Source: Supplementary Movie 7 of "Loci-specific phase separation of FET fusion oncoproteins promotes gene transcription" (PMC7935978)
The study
The authors use purified proteins and DNA Curtains, in which many single Lambda DNA molecules are tethered by one end to a lipid bilayer, lined up at barriers, stretched by buffer flow and imaged by TIRF microscopy. They study FET fusion oncoproteins on DNA and their relation to transcription. There are no cells.

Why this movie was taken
It belongs to a single-molecule transcription assay with the model fusion FUS-Gal4. The DNA carries 7 Gal4 binding sites and no apparent T7 promoter. FUS-Gal4 was loaded first; then T7 RNA polymerase fused to half of the Pol II C-terminal domain (CTD), the same CTD piece tagged with mCherry, and nucleotides including UTP-Fluor647 were added for 20 min at 37 °C. Filming came afterwards. Top, green: 488 nm laser only, DNA stained with YOYO-1. Bottom, magenta: 640 nm laser only, Fluor647, the label for new RNA. mCherry is not shown. Signals on DNA move with it when flow changes; those stuck to the surface do not. Frame interval, scale and flow state during filming are not given.

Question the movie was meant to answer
Is Fluor647 signal present on the DNA after incubation, and where does it lie relative to the green signal?

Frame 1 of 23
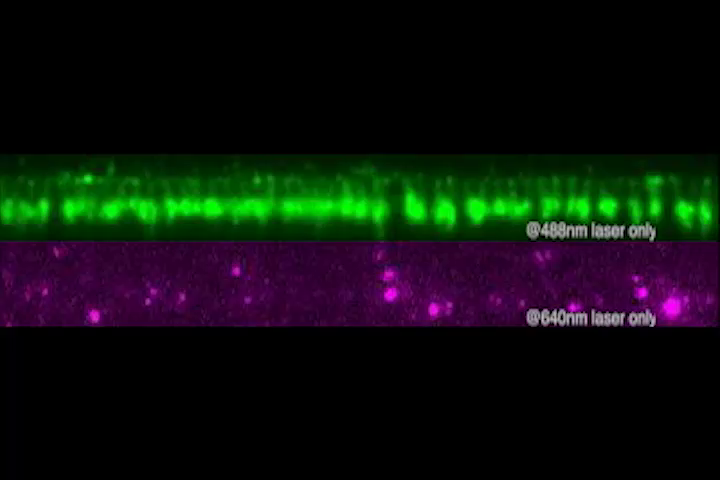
This is a reconstituted transcription system. Lambda DNA molecules, each anchored by one end to a fluid lipid bilayer, line up at a barrier where flow can extend them. FUS-Gal4 combines a Gal4 DNA-binding domain, which can recognise the seven Gal4 sites, with FUS's low-complexity region, which in other work self-associates and recruits the Pol II CTD (reviewed in PMC10195810). Because the template has no apparent T7 promoter, the CTD-fused T7 polymerase would probably depend on such contacts for recruitment. RNA it made would incorporate UTP-Fluor647, so the test is whether that label sits on DNA and moves with it.

The 20 min reaction is already over. YOYO-1 shows DNA concentrated in a row of dense clumps, with faint strands extending to one side. The DNA is probably under flow, with the strands leading back to the barrier: in a companion FUS-Gal4 movie, stretched DNA carries clumps on strands, whereas recoiled DNA packs against the barrier. FUS-Gal4 may have condensed the clumps, but DNA also coils near a free end. Fluor647 forms puncta of uneven brightness, the bright ones far fewer than the DNA clumps. Some lie level with the dense DNA row, including a bright one beside a gap in it, while others fall outside the row. These could be labelled RNA, or RNA or nucleotide stuck to the surface; one frame cannot separate them, nor show that transcription occurred.

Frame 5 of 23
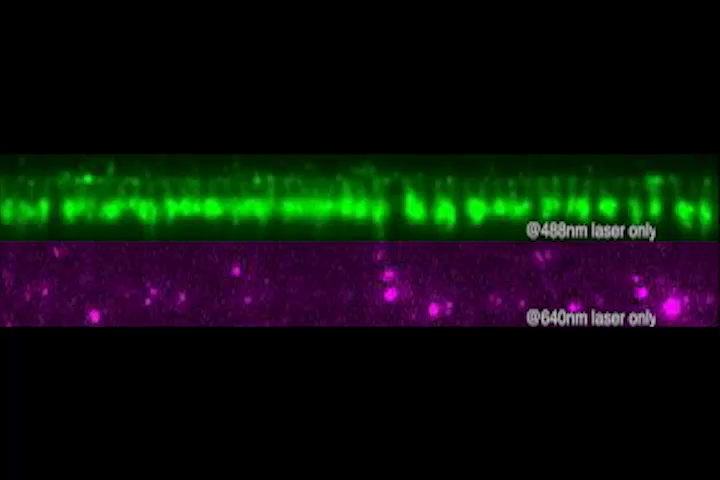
The system did not visibly change over this interval. The DNA clumps keep their shapes and places in a row held off the barrier, the faint strands still lead back to the anchored side, and every Fluor647 punctum stays where it was at similar brightness, with none gained or lost. No RNA accumulation or release is therefore visible here, as might be expected if filming only reads out the finished 20 min reaction.

This stillness does not separate RNA held on DNA from label stuck to the surface, because the DNA did not move either and the flow test has not yet been applied. Nor does it show that FUS-Gal4 has made the DNA rigid: tethered DNA would normally fluctuate, but even the fine background grain repeats, so these frames are one exposure held on screen and any such motion is lost. The informative moment would be a shift of the DNA, showing which puncta follow it.

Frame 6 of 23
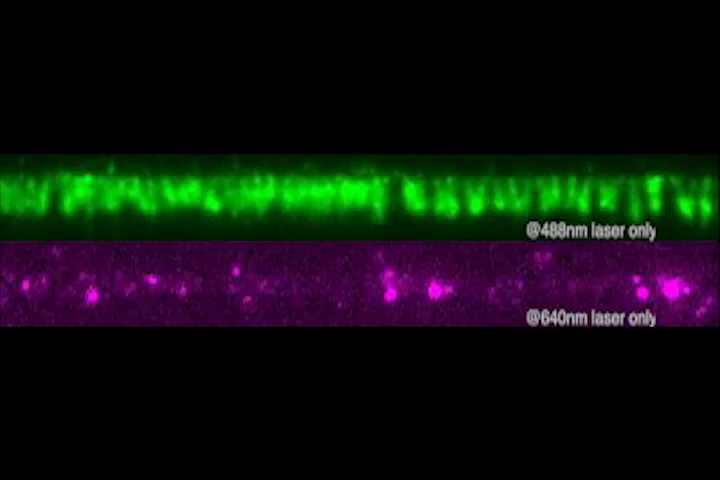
The tethered DNA has abruptly changed extension: between these frames much of the dense YOYO-1 signal shifts toward the side where faint strands lay and spreads into a taller, uneven band. That is probably recoil toward the anchored ends as flow weakens. It is only partial, because the band's outer edge retreats about half as far as the brightest part of the row.

Fluor647 now splits into two populations. Three bright puncta, one near the left end, one just right of the gap in the DNA row and one near the right end, move in the same direction as the DNA, and several dimmer ones do too. The bright pair beside the gap and several others stay put, so they are probably stuck to the surface. The bright movers start at or just beyond the outer edge of the dense DNA and end within its band or at its edge, having travelled about twice as far as the band's centre. A label near a free end would move most on recoil. The lasers were used one at a time, so the two panels may also not show exactly the same instant.

This supports labelled RNA held on DNA, although bound or trapped labelled nucleotide remains possible without controls.

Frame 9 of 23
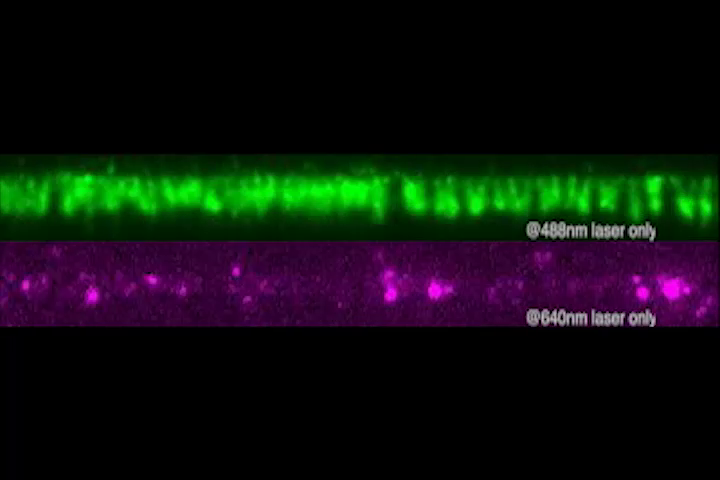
The system did not visibly change over this interval. The DNA stays in the taller, uneven band it adopted at the last shift, and the Fluor647 puncta that moved with it remain inside that band, with none lost, gained or dimmed. The puncta that ignored the shift also stay put, as label stuck to the surface should.

The shift therefore has not reversed so far, but this says little about how stably the RNA label is held. Slack DNA tethered at one end should keep fluctuating, and even the fine background grain repeats here, so these are probably copies of one exposure rather than DNA at rest. For the same reason, the abrupt jump before this pause cannot be read as the speed of recoil. A return of the DNA to its earlier position, with the same puncta following, would strengthen the case that they are attached to it.

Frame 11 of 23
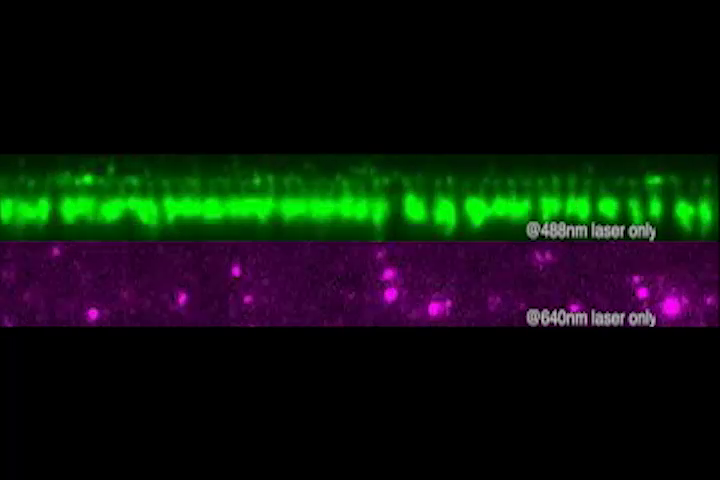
The tethered DNA has stretched out again, probably because buffer flow resumed. The tall YOYO-1 band narrows into a dense row away from the anchors, with faint strands leading back toward the barrier. The clumps re-form in much the same arrangement as before, so they survived slackening or reassemble readily. FUS-Gal4 bridging could explain this, though DNA near a free end also coils because it feels the least tension.

The three bright Fluor647 puncta, near the left end, right of the gap and near the right end, shift outward with the DNA by similar amounts and again lie at or near the outer edge of the dense row. The pair beside the gap and other surface-stuck puncta stay put. Following DNA both ways strengthens the case for attachment and argues against chance adsorption. It still does not prove the label is new RNA.

Two weaker puncta seen on slack DNA in the left part are no longer evident; whether they detached, spread or left the illuminated layer is unclear.

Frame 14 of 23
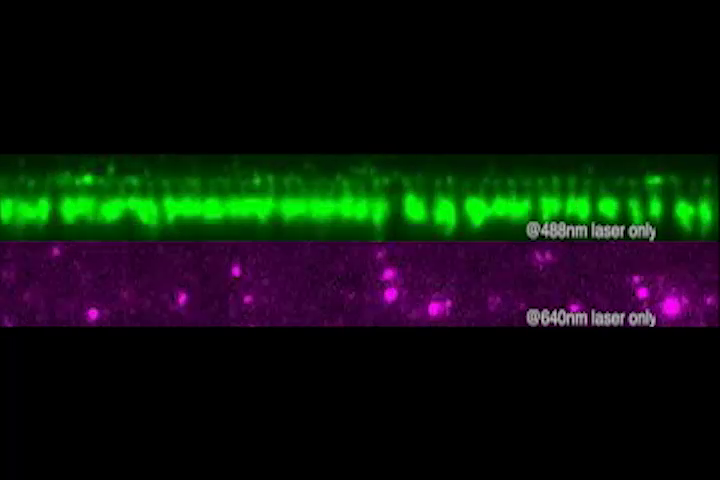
The system did not visibly change over this interval. The DNA stays extended, with its dense YOYO-1 clumps away from the barrier and faint strands leading back toward the anchors. The three Fluor647 puncta that followed it both ways remain at or near the outer edge of the dense row. The surface-stuck pair beside the gap also stays put, and no puncta appear, disappear or clearly dim.

The label is therefore still on the stretched DNA, but this adds little about how firmly it is held: flow-stretched molecules should still jitter, and the unchanged clump outlines and background grain suggest repeats of one exposure. The unchanged pattern also leaves most DNA clumps without a bright Fluor647 punctum. If the moving puncta are RNA, detectable product was probably retained on only a minority of templates, though weaker signals could be missed. Another slackening of the DNA would test whether the same puncta follow again.

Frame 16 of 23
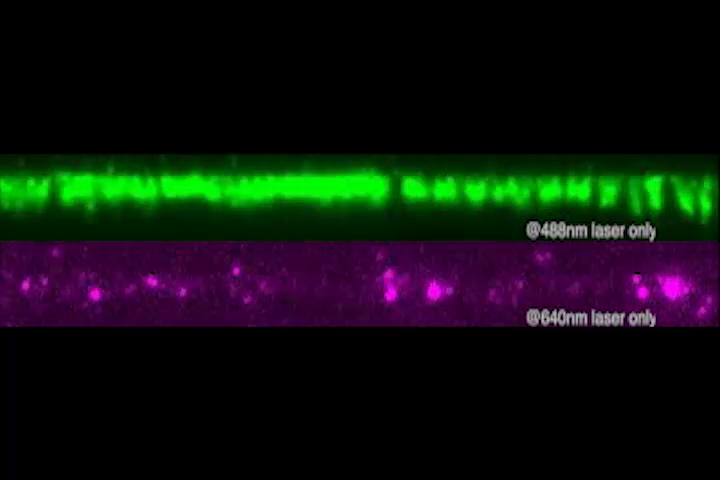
The tethered DNA has recoiled toward the barrier a second time, probably because flow weakened again. The dense YOYO-1 row shifts to the anchored side and takes in the zone of faint strands, and clumps left of the gap merge into a nearly continuous band. This recoil is more complete than the first: the band is shorter and its outer edge lies nearer the barrier, so flow was probably weaker or the DNA was caught later in its relaxation. Slack neighbouring molecules could overlap this way without new FUS-Gal4 bridging.

The same three bright Fluor647 puncta follow by about the same distance as the DNA and stop almost where they did in the first slack state. Because the DNA has withdrawn further, they now sit at or just beyond the outer edge of its band rather than inside it. The pair beside the gap stays largely in place. Repeated movement in the DNA's direction makes attachment of the label to DNA the best explanation.

Two weaker puncta in the left part are evident again, so those I listed as possibly detached were probably still DNA-bound and just poorly visible on stretched DNA, perhaps through motion or height above the surface. Fresh binding from solution is less likely but not excluded. Retained RNA fits all this, though bound nucleotide would move identically.

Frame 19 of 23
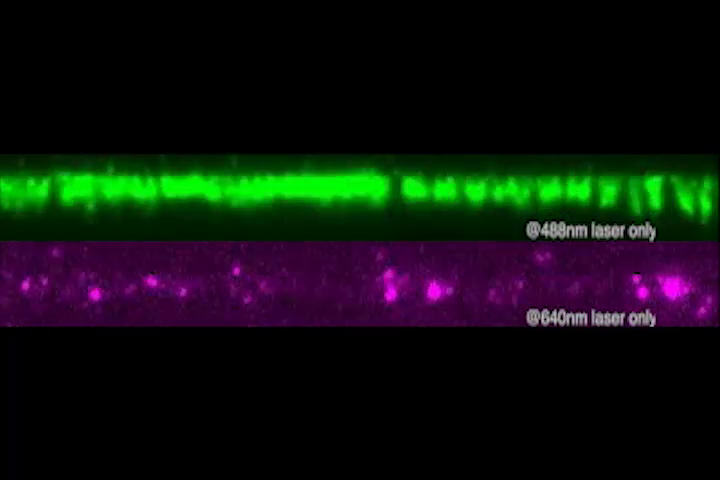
The system did not visibly change over this interval. The tethered DNA stays recoiled toward its anchors as a nearly continuous YOYO-1 band left of the gap and separate clumps to the right. The three Fluor647 puncta that followed it remain at or just beyond the outer edge of that band, the two weaker puncta in the left part are still present, and the surface-stuck pair beside the gap has not moved.

The label therefore shows no loss from slack DNA, but this adds no independent evidence of stable binding: free ends should fluctuate, so the matching outlines and grain again suggest one exposure held on screen. The persistence of the two weaker puncta likewise cannot decide between label already on the DNA and fresh binding. A second re-extension would be more telling, because those puncta should move outward with the DNA, or become hard to see again, if they are attached to it.

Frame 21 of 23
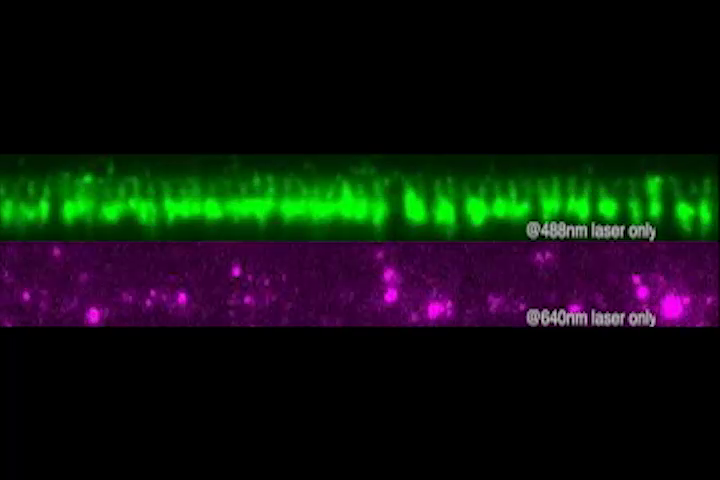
The tethered DNA has stretched out a second time, probably as buffer flow returned. The nearly continuous YOYO-1 band moves away from the barrier and resolves into separate clumps, with faint strands again trailing back to the anchors. Because the band separates so readily, the merging seen on slack DNA was probably overlap between neighbours rather than lasting FUS-Gal4 bridges.

The three bright Fluor647 puncta move outward by nearly the same distance as the DNA and return to the outer edge of the dense row, while the pair beside the gap stays nearly in place. Label has thus followed DNA through two slackening and stretching cycles, making surface adsorption a poor explanation for these puncta.

The two weaker left-hand puncta dim, but spots lie farther outward in line with them, within the dense row. Another weak punctum to their right also shifts outward, and it brightens about twofold. If these are the same puncta, they are DNA-bound. They move less than the bright ones, which would fit attachment nearer the anchors, but locally compacted DNA could shorten their travel too. Retained RNA fits, but co-movement cannot distinguish it from bound nucleotide.

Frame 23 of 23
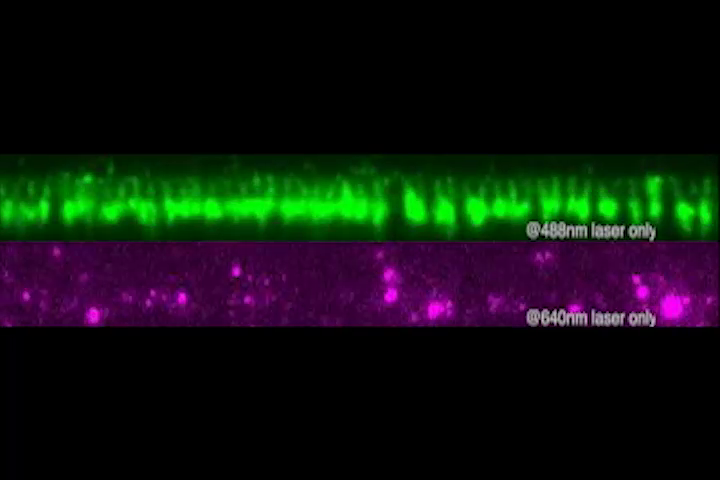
The system did not visibly change over this interval. The DNA stays extended, with its YOYO-1 clumps held away from the anchors, and the three bright Fluor647 puncta that followed it through both cycles remain at or near the outer edge of the dense row. Weaker puncta that shifted with the DNA lie within that row, and the surface-stuck pair beside the gap also stays put. As in earlier pauses, this is probably one exposure held on screen, so it adds nothing about how long the label stays bound.

The movie therefore ends with Fluor647 present on a minority of the DNA, the brightest towards its free-end side when stretched. That could mark where the polymerase worked, but label dragged outward by flow or caught in condensed DNA could lie there too. T7 polymerase is also known to start at DNA ends without a promoter (PMC11317132), which would need no recruitment by FUS-Gal4. Retained RNA made by polymerase that FUS-Gal4 recruited is a reasonable explanation, but no synthesis was seen. Reactions lacking FUS-Gal4 or polymerase, or RNase treatment, would be needed to establish it.

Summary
This reconstituted system tests whether FUS-Gal4 can bring CTD-fused T7 polymerase to DNA with no apparent T7 promoter. Gal4 supplies site recognition, and FUS's low-complexity region, known from other work to recruit the CTD (reviewed in PMC10195810), probably supplies recruitment. Any RNA made would carry Fluor647. The reaction ended before filming, so the movie shows retained label, not synthesis.

No frame interval is given, so times are frame numbers. In frames 1-5, one-end-tethered DNA is extended, with dense YOYO-1 clumps away from the barrier and faint strands leading back to it. The DNA recoils partly toward its anchors at frame 6, extends again at frame 11, recoils more fully at frame 16 and extends at frame 21, staying so through frame 23. Changing flow probably drives this. Three bright Fluor647 puncta follow both cycles, as do several weaker ones, while others, including a pair beside a gap in the DNA, stay put. The pauses are held exposures, five distinct views in all, so they reveal neither kinetics nor binding lifetime.

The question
Yes, Fluor647 is present on the DNA after incubation. The movie answers this clearly for three bright puncta, with less certainty for weaker ones, and not for whether the label is new RNA. Comparing frames 5 and 6, 10 and 11, 15 and 16, and 20 and 21 shows these puncta moving in the same direction as the YOYO-1 signal both ways, whereas surface-stuck puncta do not.

On stretched DNA (frames 1, 14, 23) the bright ones lie at or just beyond the outer, free-end side of the dense row, while weaker movers lie within it. On slack DNA the bright ones lie within the band or at its edge at frame 6, and at or just beyond its outer edge at frame 19. Such small offsets are uncertain: the lasers were used one at a time, and in companion movies the two panels can show different DNA extensions in the same frame. Most DNA carries no bright punctum. Retained RNA is a reasonable reading, but bound nucleotide would move identically.

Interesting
First, the label does not simply copy the dense DNA. In the first recoil the three bright puncta move about twice as far as the band's centre; in the second they move about as far as the DNA, yet stop in nearly the same places although the band is shorter. Weaker left-hand puncta generally move less. Label may sit at different distances from the anchor, or local compaction or separately timed panels may cause this. I am moderately unsure. Simultaneous two-channel imaging against end-labelled DNA with mapped Gal4 sites would test it.

Second, bright label is rare and lies toward the free end. Few templates may support transcription, or one may hold many transcripts; aggregates are also possible. T7 polymerase can start at DNA ends without a promoter (PMC11317132), so free-end label need not report FUS-Gal4 recruitment. The rarity is clear, its cause is not. Counting FUS-Gal4, polymerase and Fluor647 per molecule, with RNase, single-component omissions and blocked DNA ends, would help.

Third, DNA clumps recur in almost the same places after each slackening. FUS-Gal4 may condense the DNA reversibly or hold it throughout, but fixed tether positions and low tension near free ends could suffice; confidence is low. Bare DNA and DNA-binding-domain-only controls under stepped flow would separate these.

